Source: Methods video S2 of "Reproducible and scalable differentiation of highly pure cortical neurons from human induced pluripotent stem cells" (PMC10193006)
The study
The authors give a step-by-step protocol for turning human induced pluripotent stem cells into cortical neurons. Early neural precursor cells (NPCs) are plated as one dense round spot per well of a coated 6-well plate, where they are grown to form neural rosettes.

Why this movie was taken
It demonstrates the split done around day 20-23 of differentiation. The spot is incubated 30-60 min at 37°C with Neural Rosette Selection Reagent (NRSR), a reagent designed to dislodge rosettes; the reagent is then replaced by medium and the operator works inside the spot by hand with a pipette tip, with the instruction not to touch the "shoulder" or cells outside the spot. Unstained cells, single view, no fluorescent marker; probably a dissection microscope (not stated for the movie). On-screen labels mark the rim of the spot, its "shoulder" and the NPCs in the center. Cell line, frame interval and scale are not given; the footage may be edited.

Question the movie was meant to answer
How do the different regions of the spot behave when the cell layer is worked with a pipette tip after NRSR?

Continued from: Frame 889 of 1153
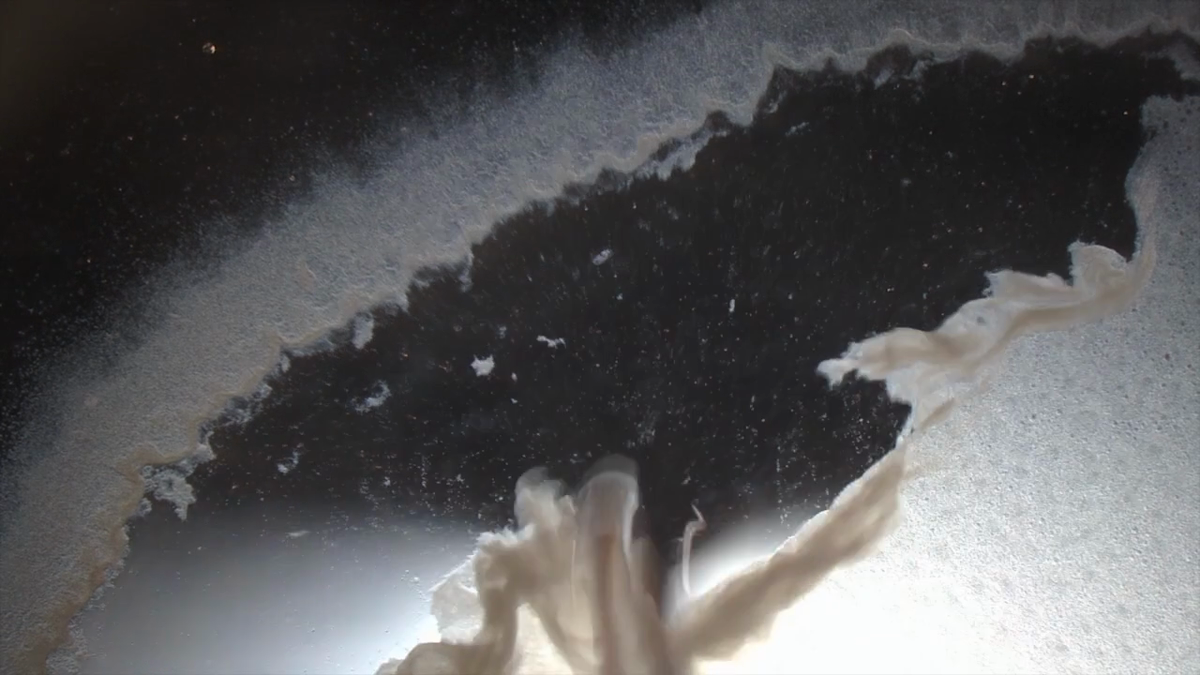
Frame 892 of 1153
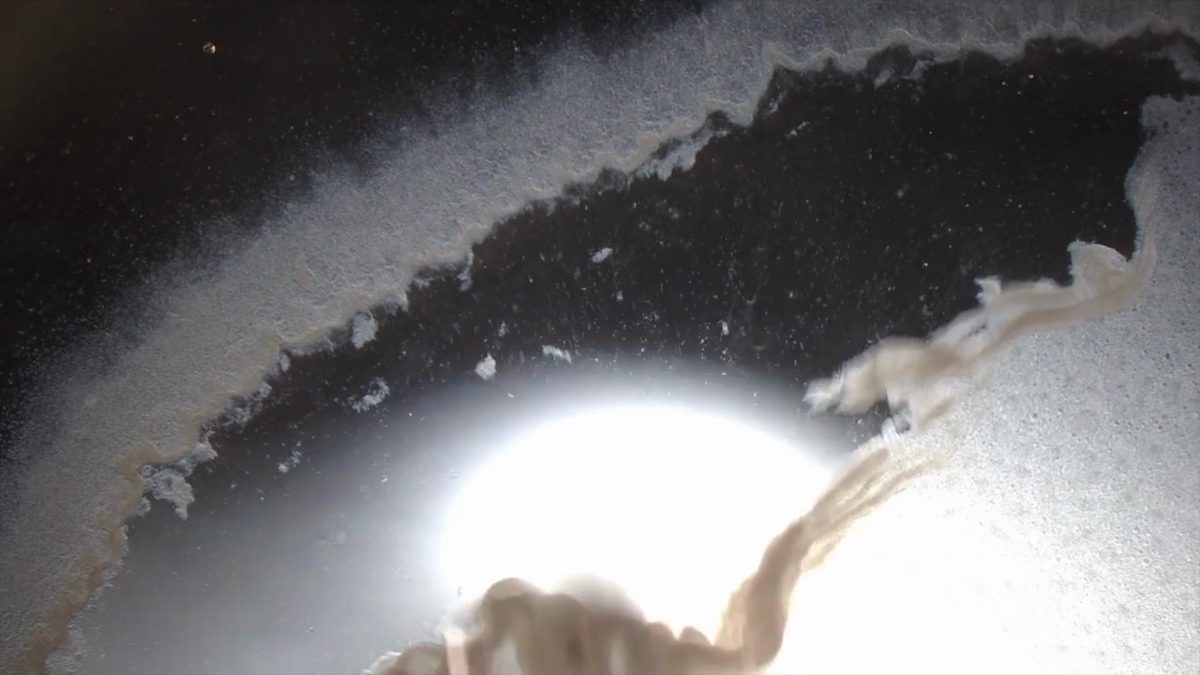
The detached NPC tissue is dragged farther toward the middle of the spot as one linked mass, so its cell–cell junctions still carry the pull after the matrix grip has failed. The upright folds that stood around the tip collapse first into a compact mound. That mound then spreads into a broader bunch of pleats, still joined to the flat layer by the long fold. The fold bends toward the bunch and narrows, and its outer end splays into fine ridges running into the still-flat tissue. These are probably tension wrinkles, where pulling force enters tissue that still holds to the dish.

The neighbouring frayed flap swings slightly toward the gap, and the notch between it and the fold now holds a ragged scrap, so the local tear has probably lengthened. Small remnants on the exposed dish shift or turn slightly but stay put, as if tethered and stirred by fluid. Glare hides whether cells remain on the newly cleared area. The shoulder does not move.

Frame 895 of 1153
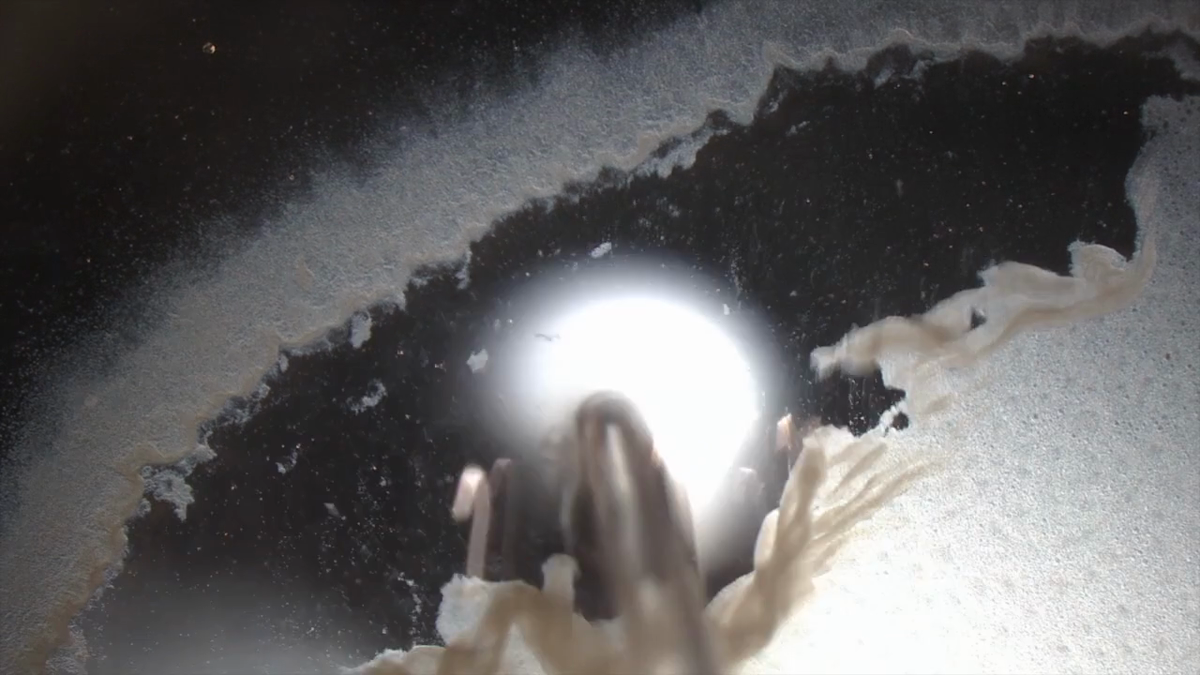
The freed NPC tissue eases back toward the gap as the tip returns over cleared dish, so part of the earlier bunching was reversible. The long fold swings outward and broadens, and the ridges at its outer end fan out more loosely into the flat layer. The frayed flap beside the notch also settles into sharper, flatter pleats. Elastic recoil of a still-linked sheet would explain this, though fluid pushed by the tip could contribute.

Recoil is incomplete: the tissue stays pleated and does not re-cover the dish, which fits lost matrix attachment. With the glare shifted, much of the newly cleared area can now be seen holding only specks and small scraps, so few cells stayed behind. Larger remnants keep nearly the same places, evidently still tethered.

The notch remains open, with ragged scraps and a small hole at its base, but tissue beyond it is continuous, so the tear has not run across the sheet. Rosette-like patches and the shoulder hold their positions.

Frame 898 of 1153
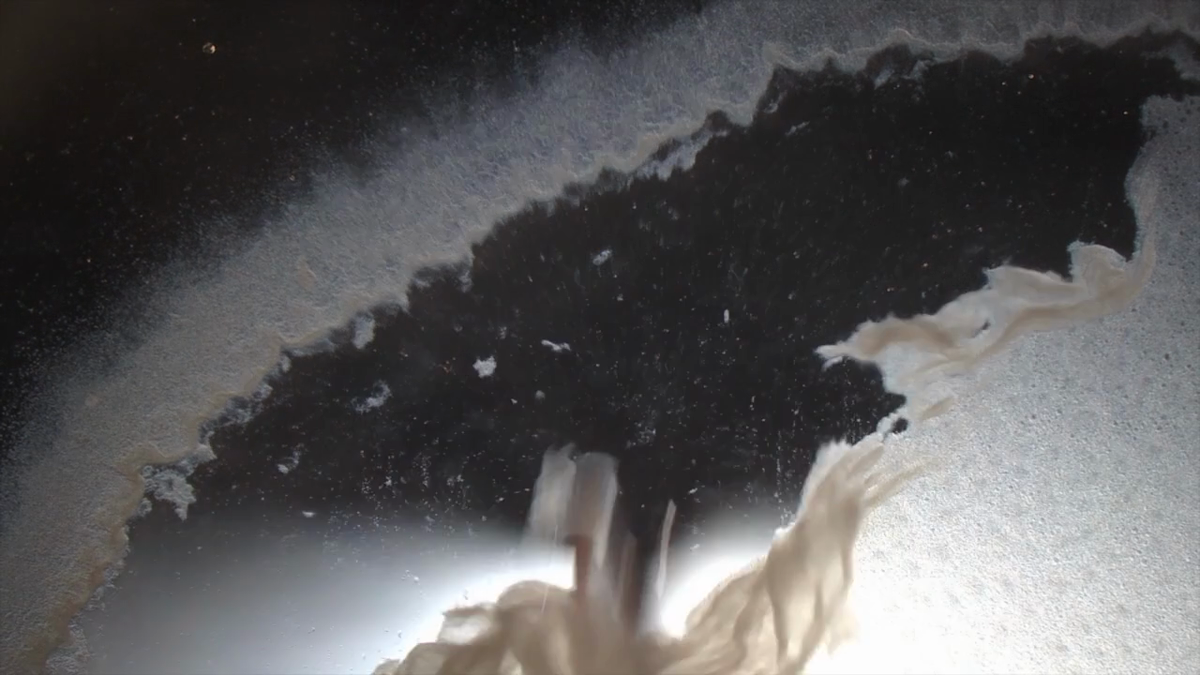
The freed NPC tissue is gathered again as the tip draws back toward the middle of the spot. The squared flap beside the tip rounds into a hump as its outer margin retreats slightly, and the long fold broadens into several overlapping pleats that now lie partly over the still-flat layer. Force therefore still passes between neighbouring parts of the sheet, and the tissue accommodates it by buckling rather than breaking into single cells. Some of the broadening may instead be the fold relaxing and flopping over.

With the glare gone from the area just swept, the dish is seen to be nearly bare, carrying only specks and a few scraps. This confirms that few cells stayed behind. The larger scraps barely move while the tissue nearby shifts, so a little residual adhesion persists.

The notch stays open but does not visibly lengthen. Rosette-like patches beyond the pleats and the shoulder keep their places, so the deformation remains local to the detached tissue.

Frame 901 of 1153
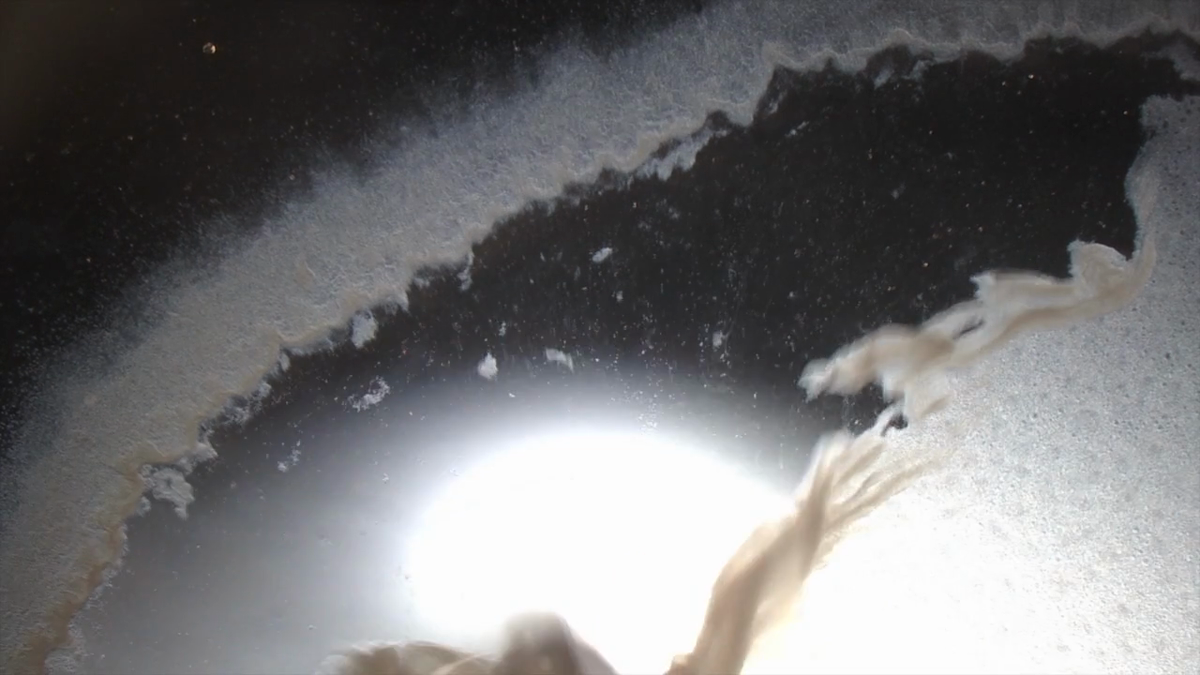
The freed NPC mass is drawn farther toward the middle of the spot in one quick pull, then eases partway back. Most of it leaves view with the tip, and a low tan margin soon reappears beside a blurred, rounded hump that is probably the returning tip. The pleats linking it to the flat layer first merge into one broad fold, then gather into a narrower, rope-like strand with ridges still fanning into attached tissue. This linkage keeps carrying load without parting, so cell–cell cohesion again outlasts matrix grip. Once gathered, the strand hardly changes, suggesting the tissue briefly settles.

The frayed flap swings toward the gap and droops over part of the notch, so the notch narrows by draping rather than healing. Elastic recoil or fluid drawn along by the tip could do this. Two scraps on the cleared dish also shift or turn while a larger one nearby stays put, so remnants are less uniformly tethered than I suggested. Rosette-like patches, where not hidden by glare, and the shoulder's overall outline hold.

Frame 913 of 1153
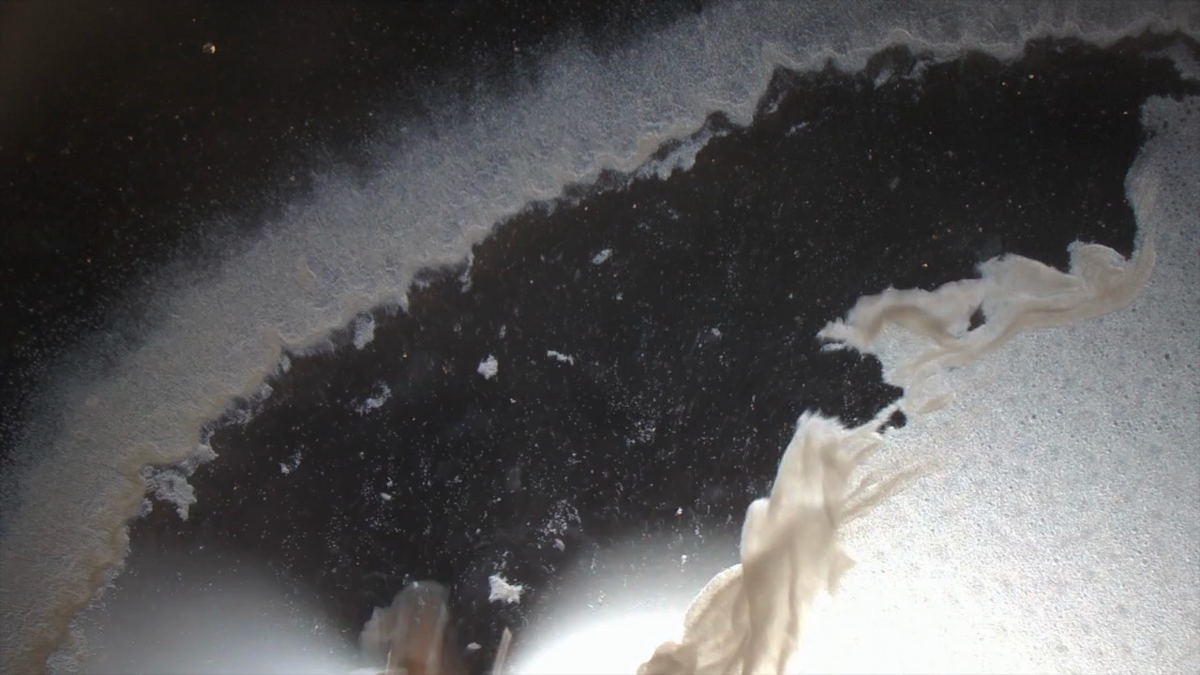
The linked NPC tissue goes through another cycle of stretch and partial recoil without visibly tearing further. As the tip sweeps back over cleared dish, the rope-like strand loosens into broad, lumpy pleats. It is then pulled narrow again, stays almost unchanged for a moment, and finally swings toward the gap and spreads with a frayed upper end. A sheet whose cell–cell junctions still carry load would behave this way, although fluid pushed by the tip probably adds to the motion.

The frayed flap lifts away from the notch, confirming that the earlier narrowing was draping. The ragged bridge and small hole at its base persist.

On the newly visible dish, a cluster of specks and a larger scrap keep their places between strokes. The scrap changes from elongated to compact, so it is probably tethered and flexible. Rosette-like patches and the shoulder hold, so peeling did not visibly spread here.

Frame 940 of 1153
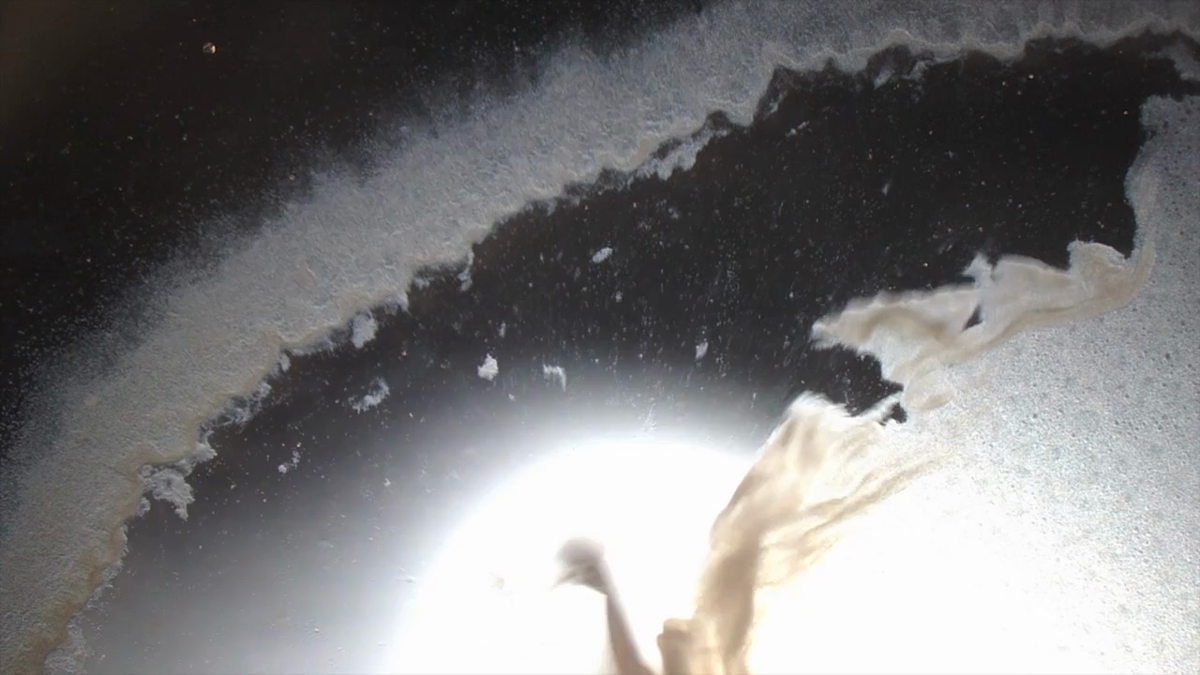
The linked NPC tissue sways and recoils under repeated strokes without visibly tearing further. Its strand shifts only modestly at first, then is drawn straighter and thinner-looking as the tip returns, while ridges still fan into the attached layer. Cell–cell junctions therefore still carry load after many cycles, and the flat layer's remaining matrix grip still resists the pull. The blurred stalk that now rises beside the strand is the tip, and its hooked end is probably a small piece of NPC tissue clinging to it: a similar pale, matte clump sat beside the tip during earlier strokes.

Scraps left on the cleared dish wag and flip between straight and bent forms but stay in place, and nearby specks blur into short streaks. These scraps are probably small cell clusters held at one end by residual adhesion and moved by fluid. Because they swing without being touched, fluid flow probably also contributes much of the frayed flap's flutter, so this motion is weak evidence for elastic recoil. The notch stays open, and the shoulder and the visible rosette-like patches hold.

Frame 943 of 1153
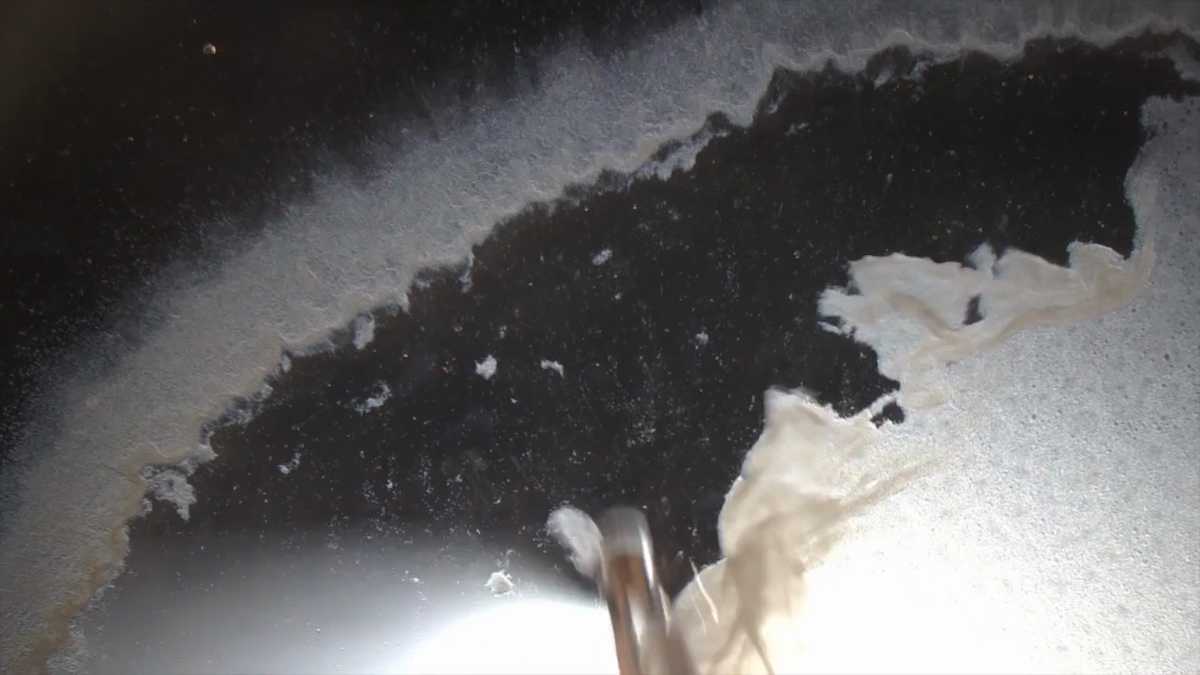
The linked NPC tissue relaxes again as the tip returns over cleared dish, and it still has not broken apart. The strand that was drawn thin spreads into a broad, lumpy fold bulging toward the gap, with ridges still running into the flat layer, so cell–cell junctions survive another load cycle. The frayed flap also opens flatter. Recoil and fluid displaced by the tip could both contribute.

The tip now stands clear of the glare with the pale, rounded clump beside it. Its dull, grainy surface resembles the torn scraps on the dish, unlike the thin, glossy reflections beside the tip, so it is probably a small piece of NPC tissue clinging to the tip. Whether it is still joined to the sheet is hidden.

The newly visible dish is largely bare, with sparse specks and one compact scrap that has kept its place, so residual attachment is patchy. The notch, visible rosette-like patches and shoulder hold.

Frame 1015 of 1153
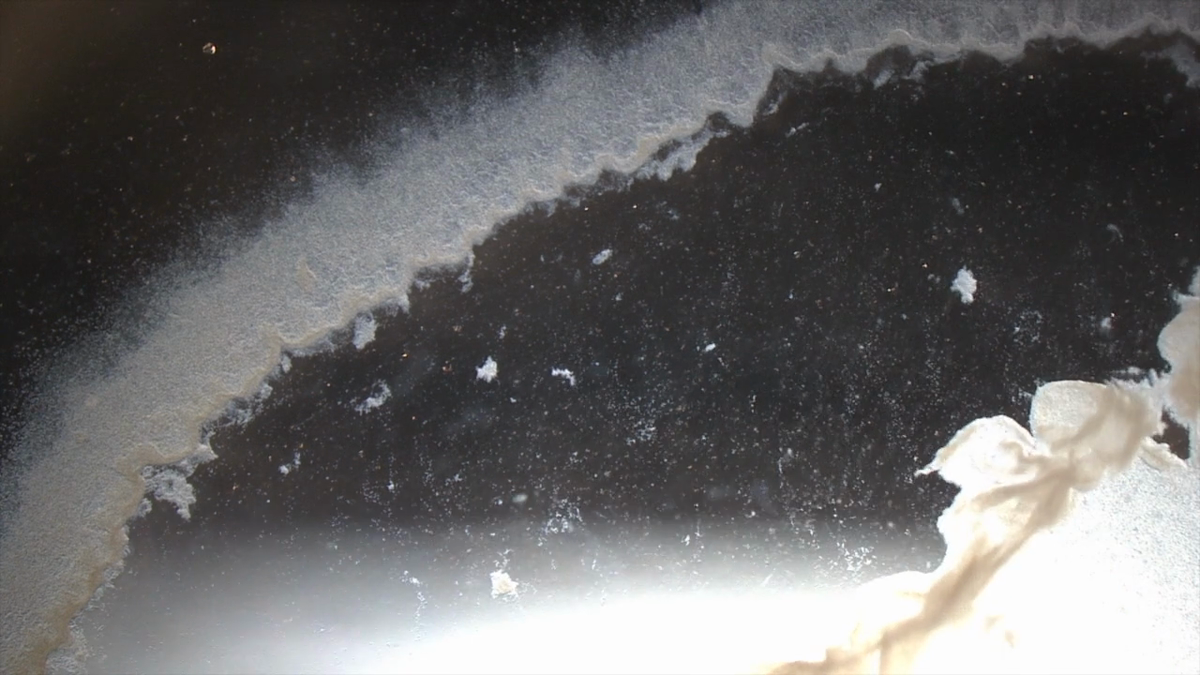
Another broad area of the NPC sheet that had still held to the dish now gives way, uncovering roughly a further tenth of the view. As the tip sweeps outward through the old notch and along the remaining margin, the frayed flap and the flat tissue behind it are gathered into one thick, lobed roll. The center's edge retreats far inward, leaving mostly bare dish with one larger scrap and patchy specks, probably small clusters or single cells. Peeling as linked tissue again points to weak matrix grip with largely preserved cell–cell cohesion, though a dark gap within the gathered tissue may be a tear.

Most of this retreat happens during the sweep. Afterward one pale lobe opens slightly and then stays nearly still, so the tissue does not re-cover the dish. The flat layer persists inside the roll, and the untouched shoulder keeps its outline.

A pale clump still travels beside the tip during the sweep, over bare dish and apart from the roll, but is no longer evident as the tip nears the end of its path. If it is tissue, it is a piece torn loose from the sheet, a small failure of cohesion.

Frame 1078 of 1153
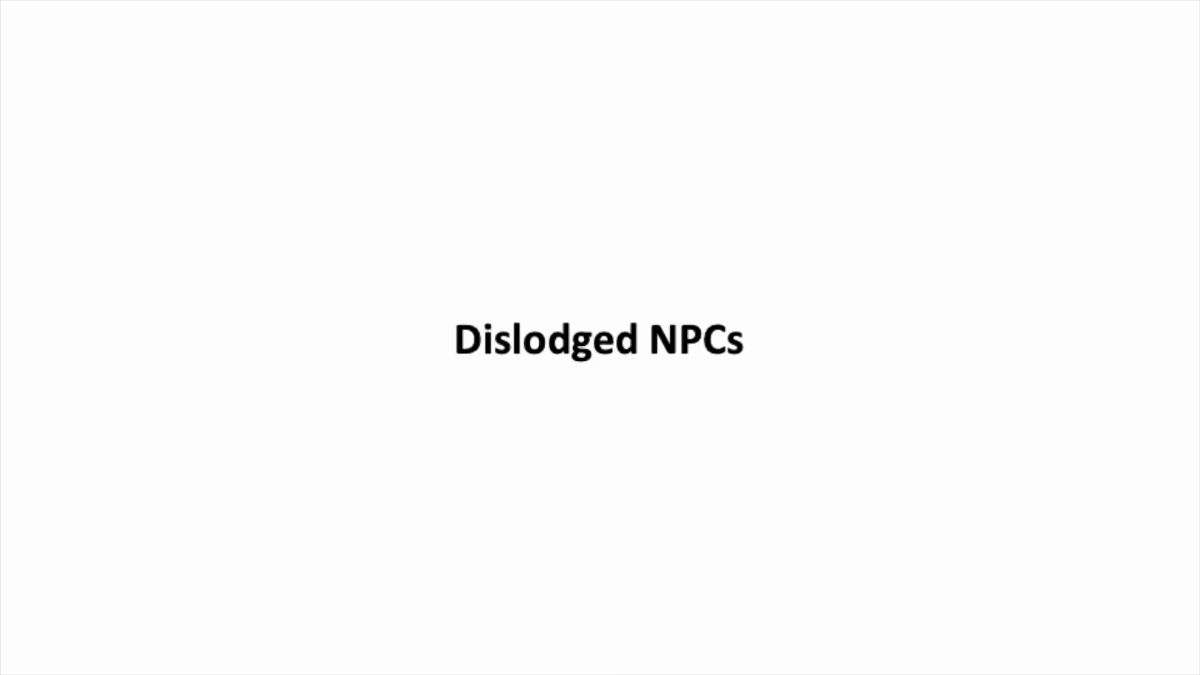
The NPC sheet is out of view, replaced by a title card announcing dislodged NPCs, so nothing new is shown about its adhesion or cohesion. When last seen, the freed tissue was a lobed roll still joined to a flat interior, and the shoulder kept its outline across a mostly bare gap. The release of that remaining interior was therefore not shown up to this point. The card's wording implies it came off during the cut, but whether by more tip strokes or by some other step is unknown.

The next view should show what state the tissue ends up in. If cell–cell junctions outlasted matrix grip throughout, the NPCs should appear as large sheets or clumps, perhaps with rosette-like patches still recognizable. Many single cells would instead mean that cohesion failed under handling. A shoulder still in place around a cleared center would support its firmer anchorage, although the operator avoided touching it on purpose.

